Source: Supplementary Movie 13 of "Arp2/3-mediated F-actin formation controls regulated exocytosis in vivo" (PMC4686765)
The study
The authors film secretion in third-instar Drosophila larval salivary glands dissected and cultured ex vivo. The secretory cells hold large granules (3-8 µm across) of mucin cargo, which fuse with the apical plasma membrane facing the gland lumen. The authors test what actin and its regulators do in this process.

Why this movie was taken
It belongs to the drug experiments. Secreting glands were treated with 3 µM latrunculin A, an inhibitor of actin polymerization, added to the medium immediately before imaging. Left panel, red: Lifeact-Ruby, reporting F-actin. Right panel, green: Zip-GFP, reporting non-muscle myosin II. Both panels appear to show the same field; cargo is not labelled. It is a confocal time-lapse, and appears to be a cropped view (Movie 14 is the full imaging frame). The printed clock runs from 00:00:00 to 00:13:30, read here as h:min:s (about 13.5 min). Scale bar 5 µm.

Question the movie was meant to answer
Under latrunculin A, what happens over time to the F-actin and myosin II signals at secretory granules, and to the granules themselves?

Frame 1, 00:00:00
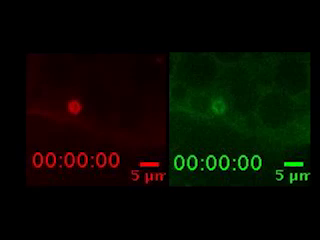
These salivary gland cells empty their mucin granules one at a time into the lumen. In this gland, other work shows that a granule fused with the apical membrane acquires active Rho1, which drives actin assembly through the formin Diaphanous and activates myosin II through Rho kinase [PMC10501449]. The resulting actomyosin shell squeezes the viscous cargo out through the fusion pore. Latrunculin A sequesters actin monomers, so filaments lost to turnover cannot be replaced; the experiment asks whether coats persist or form, whether myosin II stays without fresh actin, and what granules then do.

At this moment one granule, just on the cytoplasmic side of the faint apical cortex, carries both proteins: Lifeact marks a bright, nearly filled ring, and Zip-GFP a weaker, hollow one around the same body. That coat implies the granule has already fused, though with cargo unlabelled the pore itself is not visible. It is about 3.5 µm across, whereas round areas that exclude Zip-GFP, probably uncoated, unfused granules, reach 9-10 µm. The coated granule may therefore be partly squeezed already, or simply have started small. The drug has only just been added, so this coat was probably built before it took effect. The darker region beyond the cortex is presumably lumen.

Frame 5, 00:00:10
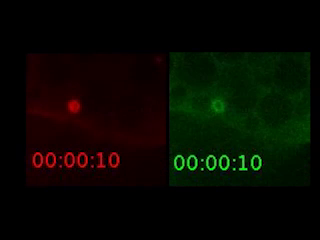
The granule's actomyosin coat is still in place 10 s on, so latrunculin A has not visibly dismantled it. Lifeact remains bright and almost filled in, and Zip-GFP still marks a ring, now a little crisper, around the same body beside the apical cortex. The granule may be slightly smaller, as expected if myosin II is still pulling on filaments already in the coat. However, the difference is only a few tenths of a micrometre between two time points, so a slight focus shift could also explain it.

Persistence this early says little about the drug's effect: latrunculin must first enter the cells and sequester monomers, and existing filaments then disappear only as fast as they turn over. The cortical Lifeact band also persists, and no neighbouring granule has gained a coat. The large Zip-excluding granules keep their size, consistent with their being unfused and not under contraction.

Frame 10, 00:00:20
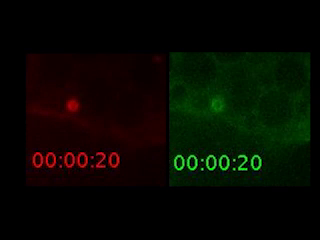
The granule's actomyosin coat is narrowing, so myosin II is probably still squeezing it. The Lifeact body is now about 3.1 µm across, down from 3.5 µm at the start, and its faint central hollow has almost closed. The Zip-GFP ring has drawn in by a similar half micrometre while still outlining a hollow body, with a fuzzier rim. Two proteins narrowing in step over 20 s strengthens the case for contraction, but the change is close to the resolution and the tissue drifted slightly as a whole, so a small focus change could contribute.

Lifeact is also slightly dimmer. In an untreated granule from the same study Lifeact brightens as its ring contracts, so dimming here could mean that filaments lost to turnover are no longer fully replaced as latrunculin ties up monomers; alternatively this coat may already be at the end of its normal life.

Myosin II remaining on the coat suggests that enough filaments persist to hold it. The cortical Lifeact band is also still present, no other granule has acquired a coat, and the large Zip-excluding granules are unchanged, so there is no clear drug effect yet.

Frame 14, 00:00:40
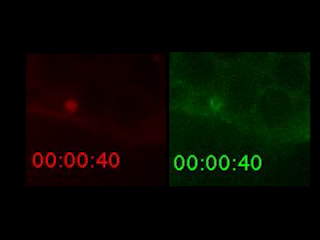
The granule's actomyosin coat now appears to be shrinking or coming apart. Lifeact has dimmed steadily since 20 s and fills a slightly smaller body. Zip-GFP loses its clear ring by 30 s and at 40 s marks a smaller, broken crescent, brighter on one side. The continuing fall in Lifeact makes the actin loss suspected at 20 s more credible, although bleaching or focus drift could add to it.

Two processes could produce this. Myosin II may be pulling the last of the granule toward the apical membrane, with the coat disassembling as it normally does when squeezing ends. Alternatively, latrunculin may be starving the coat of new filaments, leaving myosin II on uneven remnants. A coat built before the drug acted could do either, so this granule alone cannot separate them.

The cortical Lifeact band persists, so actin is not collapsing everywhere. The large Zip-excluding granules remain uncoated and unchanged in size.

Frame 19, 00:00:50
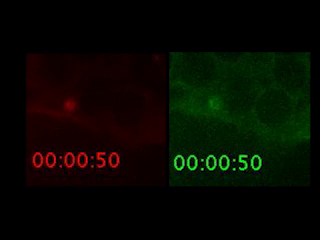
The granule goes on losing its actomyosin coat, with actin and myosin II declining together. Over these 10 s Lifeact becomes a little dimmer and more compact, while the Zip-GFP crescent fades into a diffuse patch, still slightly stronger on one side. Myosin II is therefore not building up as actin falls; it probably leaves as its filaments disappear, although Rho1 signalling could also be ending.

The Lifeact band at the adjacent apical cortex stays at least as clear as before, so bleaching alone is an unlikely cause of the granule's dimming. A small focus shift remains possible, because the large Zip-excluding granule now has a sharper edge. The granule stays beside the cortex without visibly merging into it, so the end of normal squeezing and drug-induced coat loss still cannot be separated. No other granule has gained a coat, but under a minute is too short to call that a block.

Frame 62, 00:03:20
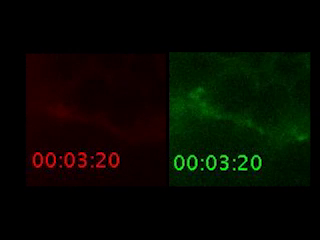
The original granule has lost its ring-shaped actin and myosin II coat and is reduced to a small Lifeact patch on the apical cortex. Between 50 s and about 2:30 its Lifeact kept fading and its position closed on the cortex, where a faint patch now remains in continuity with it. This resembles a squeezed granule merging with the apical surface, though a stalled remnant lying on the cortex would look the same; without a membrane or cargo marker, neither is shown.

The cells can still localize myosin II. Before the current time, Zip-GFP ringed another granule-sized body, about 4 µm across, from roughly 1:50 to 2:20 with no matching Lifeact ring, then broke into patches and faded within about 30 s. Zip-GFP now marks a small hooked structure nearby, again without comparable Lifeact, and stands out more along the apical cortex. The cortical Lifeact band is about as bright as at the start, so general bleaching is a poor explanation for the missing ring. Latrunculin is probably blocking coat polymerization while upstream recruitment of myosin continues. Residual filaments too sparse to detect remain possible.

This weakens my earlier inference that myosin II on a granule implies abundant filaments. The patchy, short-lived ring suggests, but does not prove, that myosin without a robust actin shell cannot sustain an organized contractile coat.

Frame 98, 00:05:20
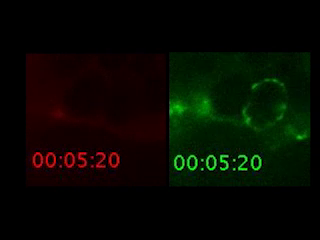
Myosin II is now assembling on a large granule beside the apical cortex without a detectable actin coat. Zip-GFP appears there as faint arcs at about 4:30, then brightens over roughly 50 s into a nearly complete but beaded ring, about 11 by 14 µm, while Lifeact shows no matching rim. Recruitment is more likely than focus drift, because the arcs strengthen at a near-constant diameter.

Fusion has probably activated Rho1 and Rho kinase at this granule's membrane, bringing in myosin II while latrunculin blocks actin assembly. In dividing Drosophila cells, too, myosin II reaches the cortex independently of F-actin but needs Rho1 and Rho kinase [PMC1762308]. The cortical Lifeact band and the spot left by the first granule both remain visible at their earlier brightness, so bleaching does not explain the missing rim, though sparse filaments could be missed. The granule has not clearly shrunk, as expected if myosin II lacks a continuous actin network to pull on, although contraction could simply be late.

The uncoated neighbour is enlarging, from about 8 µm across at 3:00-4:00 to about 10.5 µm now, perhaps by fusing with other granules, although a changing optical section could add to this.

This ring outlasts the earlier one, so my suggestion that myosin rings without actin are short-lived no longer holds generally. Zip-GFP also gathers in diffuse clumps near the cortex, perhaps collapsed coats or displaced cortical myosin.

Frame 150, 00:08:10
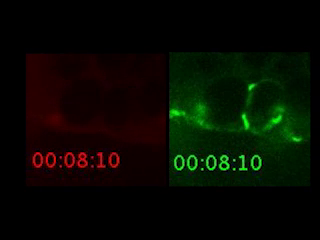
Myosin II has stayed on the large granule but no longer forms an even coat. By 7:10 the beaded ring has coalesced into a short bright bar and a streak flanking the apical end, plus a spot on the far side, with only faint Zip-GFP between them. This pattern barely changes through 8:10. The granule stays about the same size, while its uncoated neighbour has gone on enlarging to about 12 µm across and the side between them has flattened.

Lifeact still shows no rim, so myosin II is probably clustering by pulling in sparse remnant filaments or by self-association, rather than contracting a continuous shell. Local forces may flatten the membrane, but pressure from the expanding neighbour is at least as likely. In latrunculin-treated glands with labelled cargo, from the same study, large granules swell by fusing with others, which could be happening to this neighbour; no fusion event is visible here. With myosin II present for over three minutes, late contraction, which I left open at 5:20, is now less likely. Persistence of myosin suggests that Rho1–Rho kinase signalling continues, or that clustered myosin turns over slowly. Thin actin below detection remains possible, although the adjacent cortical Lifeact band is still clearly seen.

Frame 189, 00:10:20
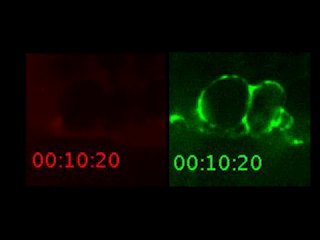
A second large granule is now recruiting myosin II, again without a detectable actin coat. This is the neighbour that had excluded Zip-GFP. A crescent has sharpened along its outer flank by 9:20, then a faint arc on its cytoplasmic side strengthens until Zip-GFP surrounds most of it by 10:20. The apical side carries only fragments. Its enlargement has largely stopped, leaving it 12-13 µm across. The granule has probably fused with the apical membrane and activated Rho1–Rho kinase, so upstream signalling seems to work under latrunculin, though no marker shows the fusion itself. The diffuse clump on that flank at 8:10 may have been early recruitment rather than a collapsed coat, as I suggested for such clumps.

The first granule keeps its bright clusters and regains more rim signal, and a small myosin-lined ring, perhaps a small granule or folded membrane, appears on its flank. Neither large granule clearly shrinks. Lifeact shows the apical cortex about as brightly as at the start, but nothing at either myosin rim. Sustained myosin II without a robust actin shell therefore appears insufficient for squeezing, although sparse filaments could go undetected.

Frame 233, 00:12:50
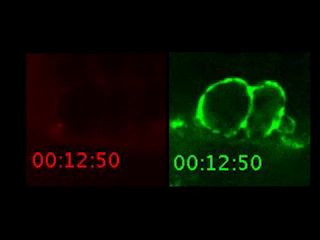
The second granule has gone from partial recruitment to a nearly complete myosin II coat, yet still does not squeeze. By 11:50 Zip-GFP had thickened across its cytoplasmic side, and after that the coat changed slowly. Its diameter stays about the same, so more than two minutes of myosin accumulation has produced no measurable contraction; in an untreated granule from the same study, the actomyosin ring lost about a third of its diameter in about two minutes. One shoulder has flattened slightly, suggesting at most uneven local tension.

Lifeact marks no rim, only the cortical band and a persistent spot where the granule's flank meets it, the remnant of the actin-coated granule seen at the start. With latrunculin blocking filament assembly, myosin II probably lacks a connected network through which to pull. Because cortical Lifeact has kept its brightness, bleaching is unlikely to hide a substantial coat, though sparse actin could be missed.

Both granules carry least myosin on their lumen-facing side, where the second has fragments and the first a gap. This polarity fits membranes joined to the apical surface, but does not show a pore. The first granule has also regained a stronger rim without shrinking, so the clustering at 8:10 was not an irreversible collapse. Continued recruitment suggests that upstream signalling remains active.

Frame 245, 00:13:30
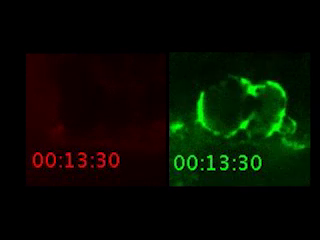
The second granule's myosin II coat opens at two places, probably because the granule is fusing with its neighbours rather than squeezing. Zip-GFP thins on its cytoplasmic side by 13:00, and the gap then widens as the bright segment beside it shortens toward the junction between the two large granules. Over the same interval the strip of Lifeact-containing cytoplasm that separated this side from another granule-like body above it disappears, so the two dark interiors look continuous. The shared wall fades next and is open by 13:30, leaving a thick knot at one end and a tapered stub at the other. The remaining arcs stay sharp and in place, so focus drift is an unlikely cause.

Compound fusion would explain both openings: joining an uncoated granule would insert myosin-free membrane, and the wall would retract once the two large granules joined. Latrunculin-treated glands with labelled cargo, from the same study, show this same sequence, a deeper granule merging and then an adjacent one. Here, without a membrane or cargo marker, fusion remains an inference. Myosin II tearing a coat with too little actin to hold it together, or local dissociation, could also open gaps.

Neither granule clearly shrinks, and Lifeact still shows no rim. Overall, myosin II reaches granules without a detectable new actin coat, but its coat becomes uneven and opens without visible squeezing.

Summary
Salivary gland granules fuse with the apical membrane and, as other work shows, Rho1 then builds actin through Diaphanous and activates myosin II through Rho kinase to squeeze cargo out [PMC10501449]. At 0:00 one small granule, about 3.5 µm across, carries both proteins, in a coat probably built before latrunculin acted. The coat narrows and fades from about 0:20 to 0:50; by 3:20 only a small Lifeact patch on the cortex remains, through either normal completion or drug-induced loss, and that patch persists.

After that, myosin II appears on granules without a detectable Lifeact rim. One ring breaks up within about 30 s. A large granule gains myosin II from 4:30, and by 7:10 it has gathered into clusters. The kymograph shows the apical flank cluster brightening around then and persisting to the end, shifting lumenward together with the apical cortex. A neighbouring granule enlarges from about 8 to 12 µm between 4:00 and 8:10, is mostly encircled by myosin II at 10:20 and nearly fully by 12:50. Its coat opens from 13:00, next to another granule-like body, and the wall shared with the first large granule loses myosin by 13:30, probably through compound fusion. Neither large granule clearly shrinks, probably because myosin II lacks a connected actin network.

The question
The movie answers this largely. The first granule's actin coat disappears (0:00–3:20) and no later granule gains a detectable one, although the cortical Lifeact band stays about as bright as at the start. Myosin II still reaches granules, but becomes uneven, clusters and opens (5:20, 8:10, 10:20, 13:30). The two large granules stay expanded for roughly nine and at least three minutes after recruitment begins; in an untreated granule from the same study, Lifeact brightens and the ring narrows by about a third in two minutes.

Separation of myosin recruitment from robust actin assembly is therefore well supported, and failed squeezing is likely. Steady cortical Lifeact argues against bleaching as the cause of the missing rims, but sparse actin could be missed. Unlabelled cargo and membrane leave fusion and release unproven, and few granules are visible in this crop.

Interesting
Myosin II becomes about three times brighter on the large granules (10:20–13:30) than on the initial actin-coated one. Actin assembly or successful squeezing may normally end Rho signalling and limit recruitment. I am moderately sure of the difference but unsure of the cause, since granule size differs. A Rho1 activity sensor and Zip-GFP photobleaching recovery, with and without drug, would separate prolonged signalling from slow turnover.

Myosin II disappears from the second granule's cytoplasmic side and then from the wall between the two granules by 13:30. Compound fusion is the leading explanation, because Lifeact-containing cytoplasm on the cytoplasmic side vanishes at the same time and cargo-labelled glands under the same drug show granules merging. The actin coat may normally keep fused granules from joining others. A torn coat is not excluded; a membrane marker and a dye entering from the lumen would show whether the compartments join.

At 12:50 both granules have least myosin II on their lumen-facing side. The apical membrane or fusion pore may exclude recruitment, although the pattern is incomplete and changes by 13:30, when the second granule has an apical arc. I am moderately unsure. Three-dimensional imaging with membrane and Rho1 markers could locate the pore and test whether signalling is lower there.

